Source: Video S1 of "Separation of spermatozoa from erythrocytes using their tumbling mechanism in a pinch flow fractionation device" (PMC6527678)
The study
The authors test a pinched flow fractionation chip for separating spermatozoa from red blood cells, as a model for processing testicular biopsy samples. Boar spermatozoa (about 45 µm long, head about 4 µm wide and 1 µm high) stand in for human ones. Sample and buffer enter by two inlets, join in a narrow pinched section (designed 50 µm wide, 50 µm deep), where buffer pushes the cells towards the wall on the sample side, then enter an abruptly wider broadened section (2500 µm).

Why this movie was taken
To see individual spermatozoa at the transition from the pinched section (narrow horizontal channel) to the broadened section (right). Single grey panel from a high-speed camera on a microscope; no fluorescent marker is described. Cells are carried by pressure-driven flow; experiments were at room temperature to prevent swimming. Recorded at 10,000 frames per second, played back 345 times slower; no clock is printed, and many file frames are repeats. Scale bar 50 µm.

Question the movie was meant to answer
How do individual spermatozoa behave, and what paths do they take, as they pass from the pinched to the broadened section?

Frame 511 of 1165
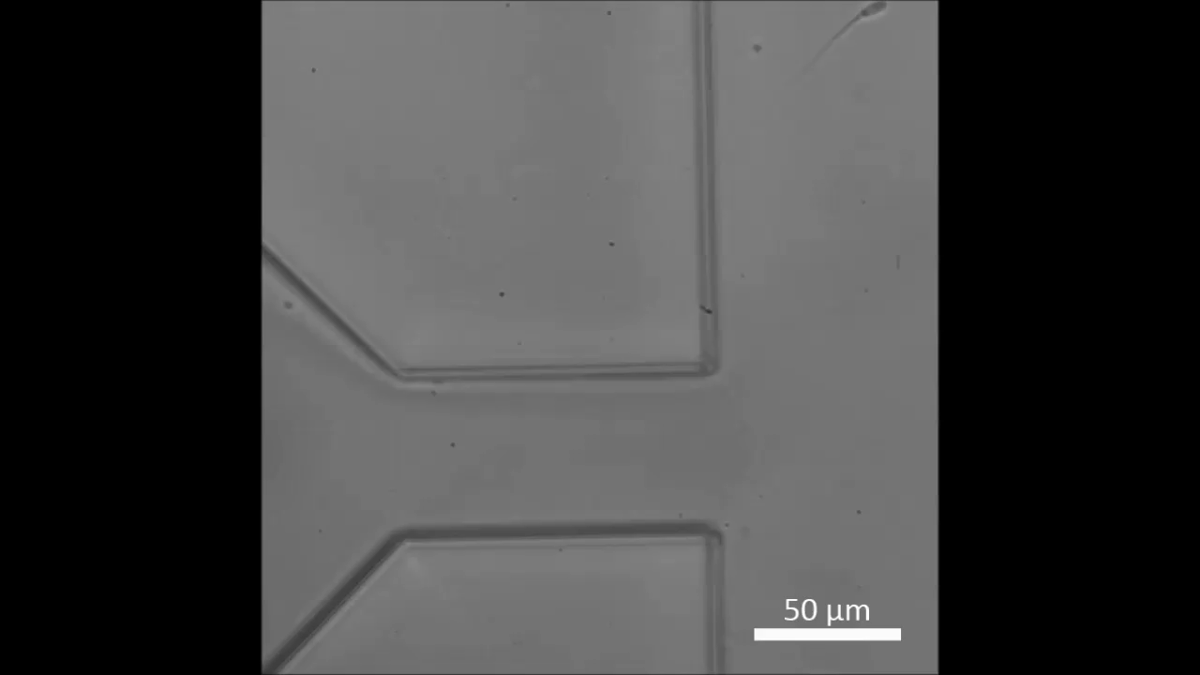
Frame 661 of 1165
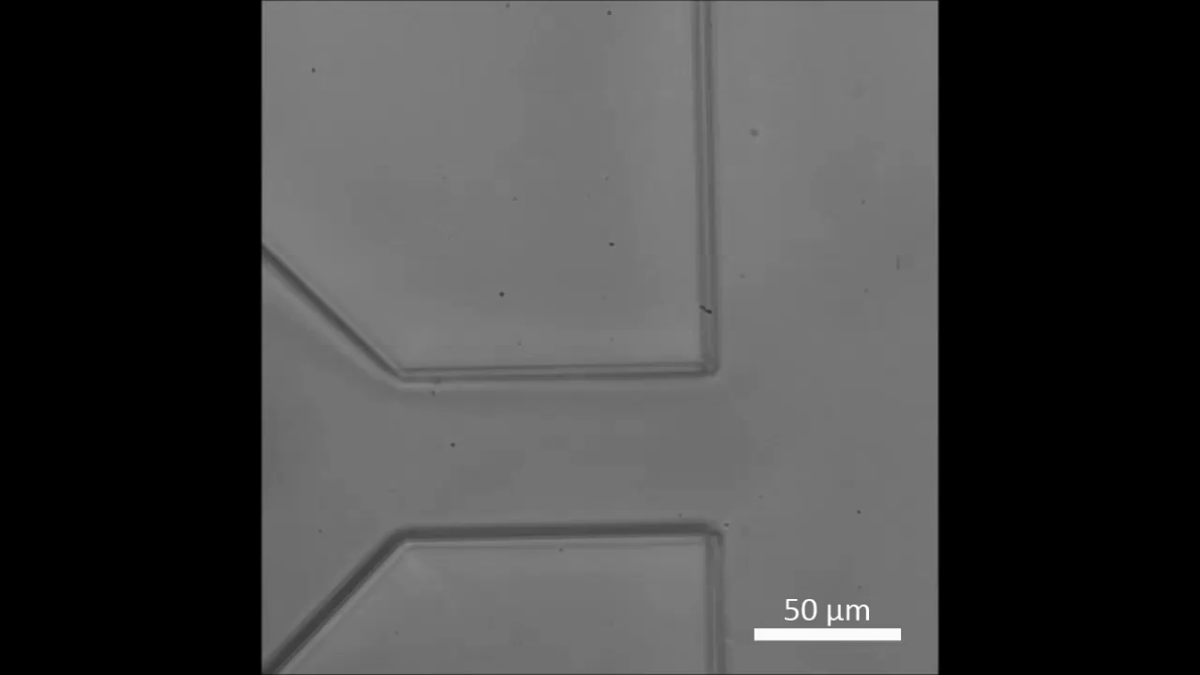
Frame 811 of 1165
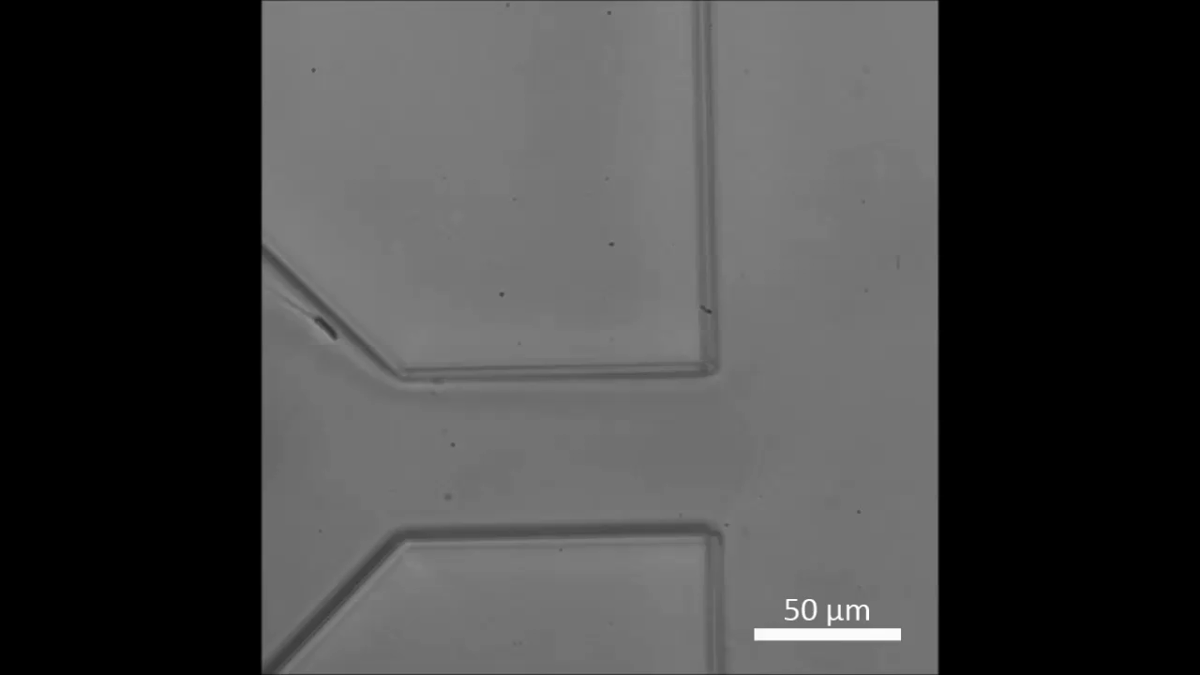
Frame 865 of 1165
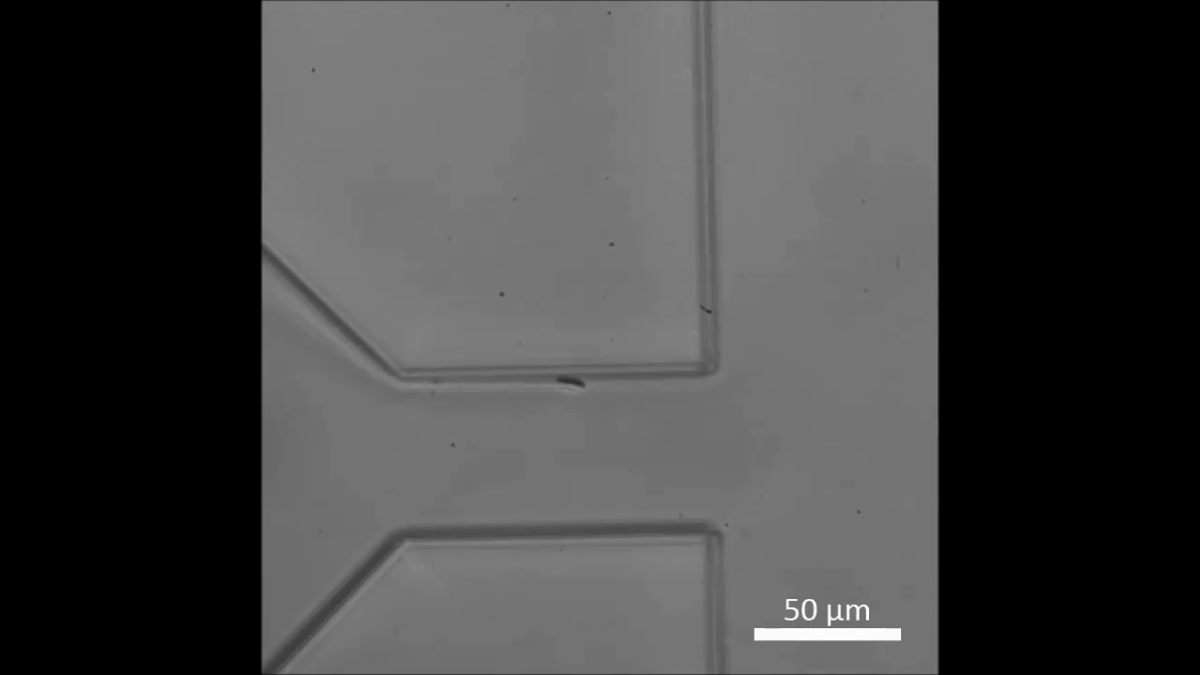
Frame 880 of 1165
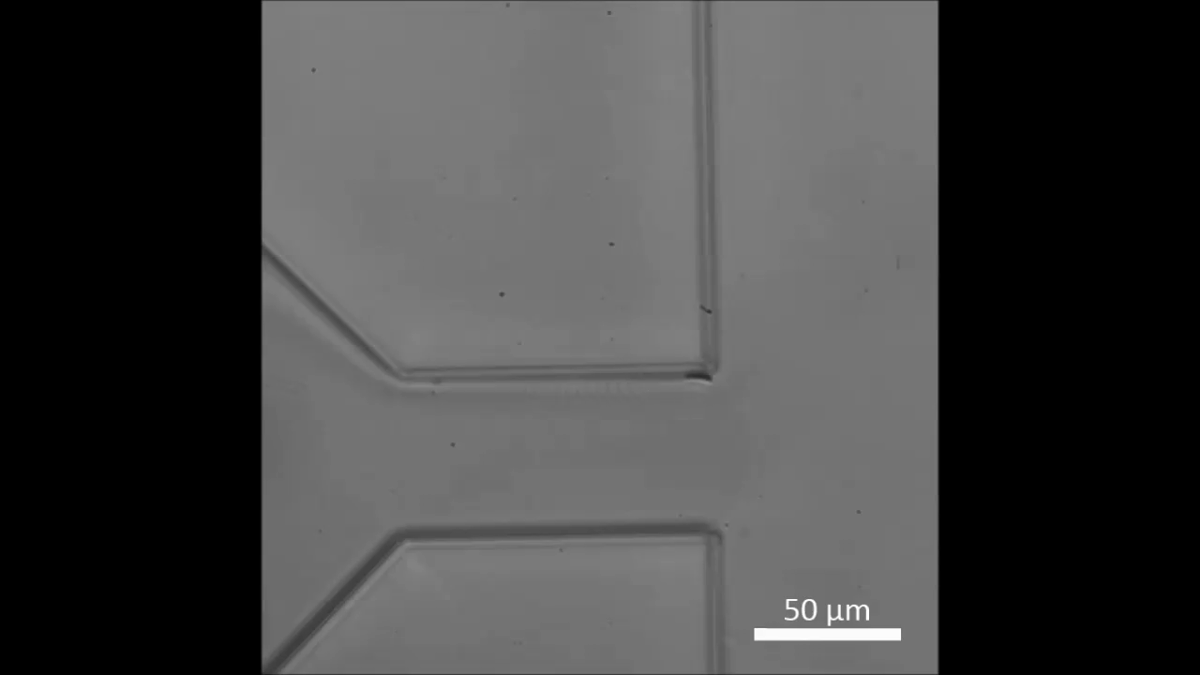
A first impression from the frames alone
The end of the sperm that leads through the pinch appears to set its lane. Seen: the two head-first sperm (first and third) are both about 28 µm from the side wall near the edge of view, while the two tail-first sperm (second and fourth) are about 52 and 43 µm out. The background treats lane as a readout of cell size, but these cells are of one type and nominally one size. Inference: a leading tail sits in slow fluid beside the wall, so the faster head vaults over it onto outer streamlines. A head-first cell trails its tail stably and turns only at or after the corner. One cell type would then split into two lanes by polarity, broadening the sperm band at the outlets. Only four cells were seen and their depth is unknown.

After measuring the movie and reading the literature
Leading end decides where sperm head lands
In four sperm leaving a narrow channel, the two that came tail-first had their heads about 20 µm farther from the wall than the two that came head-first, but their mid-bodies were not farther out, so most of the gap shows which way each cell points.

What could not be tested comes first: the sperm leave the view before they align with the flow, their depth is unknown, and only four were filmed. The other two movies cannot show which end leads.

The first reader saw that two sperm arriving head-first ended near the side wall and two arriving tail-first ended farther out, and proposed that the leading end sets a cell's lane. The positions are right. Near the top of the view the heads lie 27 and 30 µm from the wall in the head-first cells and 51 and 44 µm in the tail-first ones. The polarities are right too, including the blurred fourth cell.

The turning is as described. In the second cell the tail stands towards the pinch wall and the head swings over it; the fourth does this at the exit. In the first and third the head hugs the corner and the tail swings outward afterwards. In four of four cells the trailing end goes outward, the sense that wall shear would give. That cause is inferred.

This changes the meaning of the lane. Head-first cells come to lie with the tail outward, tail-first cells with the tail wallward, so head position carries an opposite offset in the two groups. I compared points along the body at the same downstream distance. The tail-first minus head-first difference is +31 µm at the head tip, +20 at 7 µm behind it, +7 at 15 µm, +3 at 18 µm and -4 at mid-body. Which point follows the stream is a rough estimate, about 19 µm from the tip. Near there the groups overlap. If the true centre were 15 µm from the tip, a lane difference of 7 µm would remain, in the first reader's direction. So most of the split is orientation, and a small lane shift is not excluded. Broadening of the sperm band at the outlets is untested.

Other measurements against a simple reading: the second cell was about twice as far from the pinch wall before it vaulted, and stays 6-7 µm outside the others even at 18 µm. Tail-first cells moved slowly in the pinch, from a tail in slow fluid or a different depth.

The paper already reports tumbling, a semi-random final angle and a wide spread, and illustrates one head-first cell. It does not sort cells by leading end, and its histogram uses the head. Figure S1 could not be opened. This is a modest measurement caution and a new case of known shear rotation. It could be checked by scoring the leading end at the pinch and measuring mid-body position far downstream.

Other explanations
1. Polarity sets the lane of the whole cell (first reader). For: the vault is seen in 2 of 2 tail-first cells; heads separate 2 against 2; a drag centre 15 µm or less from the tip would leave +7 µm or more. Tail-first cells were slow in the pinch, as a tail in slow fluid would make them. Against: at 18 µm one tail-first cell (4) lies level with the head-first cells, and at mid-body both are level or closer to the wall. About 0.2 as a smaller, real lane shift.
2. Different pinch position. Cell 2's head was already about 5.5 µm from the wall before vaulting, against 2.5-3.1 for the others, which may explain its outer position. It cannot explain cell 4, whose pinch distance matches the head-first cells. A contributor in 1 of 4 cells.
3. Different depth. The lower pinch speeds of cells 2 and 4 would fit cells nearer floor or ceiling. Against: similar head speeds in the broadened section, a weak proxy. Depth was not measured. About 0.05 as main cause.
4. Chance or tracking artefact. Head-tip positions change by under 1 µm between thresholds at y = 110, so tracking does not make the gap. Complete separation of 2 against 2 arises by chance 1 time in 3 (two-sided), so the count proves nothing; the visible rotation carries the argument.

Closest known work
Nearest: PMC6527678 (opened; the source). Same cells, same tumble, wide head-position spread blamed on tumbling angle. Left as new: the split by leading end, the tail-first vault, and that the head difference shrinks to near zero towards mid-body, in 4 cells.
PMC8000912 (opened by keyword): review of non-spherical particles; Jeffery tumbling, and lateral equilibrium set by rotational diameter. Same rotation physics; no pinch and no leading-end effect in the passages returned.
PMC8042033 (opened by keyword): says pinched flow fractionation depends heavily on cell shape at the small junction; no polarity data in the passages returned.
PMC8397192 (opened by keyword): only lists pinched flow fractionation as a possible sperm method.
PMC5082759 (abstract opening only, not opened): near-wall shear reorients E. coli.
Liu et al. (sperm/epithelial pinched flow, cited in the source as poorly focused) did not come up in search and was not read.

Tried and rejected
Frame-difference bursts (every 15 kept frames) look like video key frames, not splices in the tracks. Automatic tail tips were incomplete (longest chords 34-38 µm of 45), so I compared points at fixed distances behind the head tip at three thresholds. S2 and S3 were inspected for polarity and cannot show it. Depth by focus was not attempted; speed was a weak proxy. Ten literature searches found no leading-end split in pinched flow.

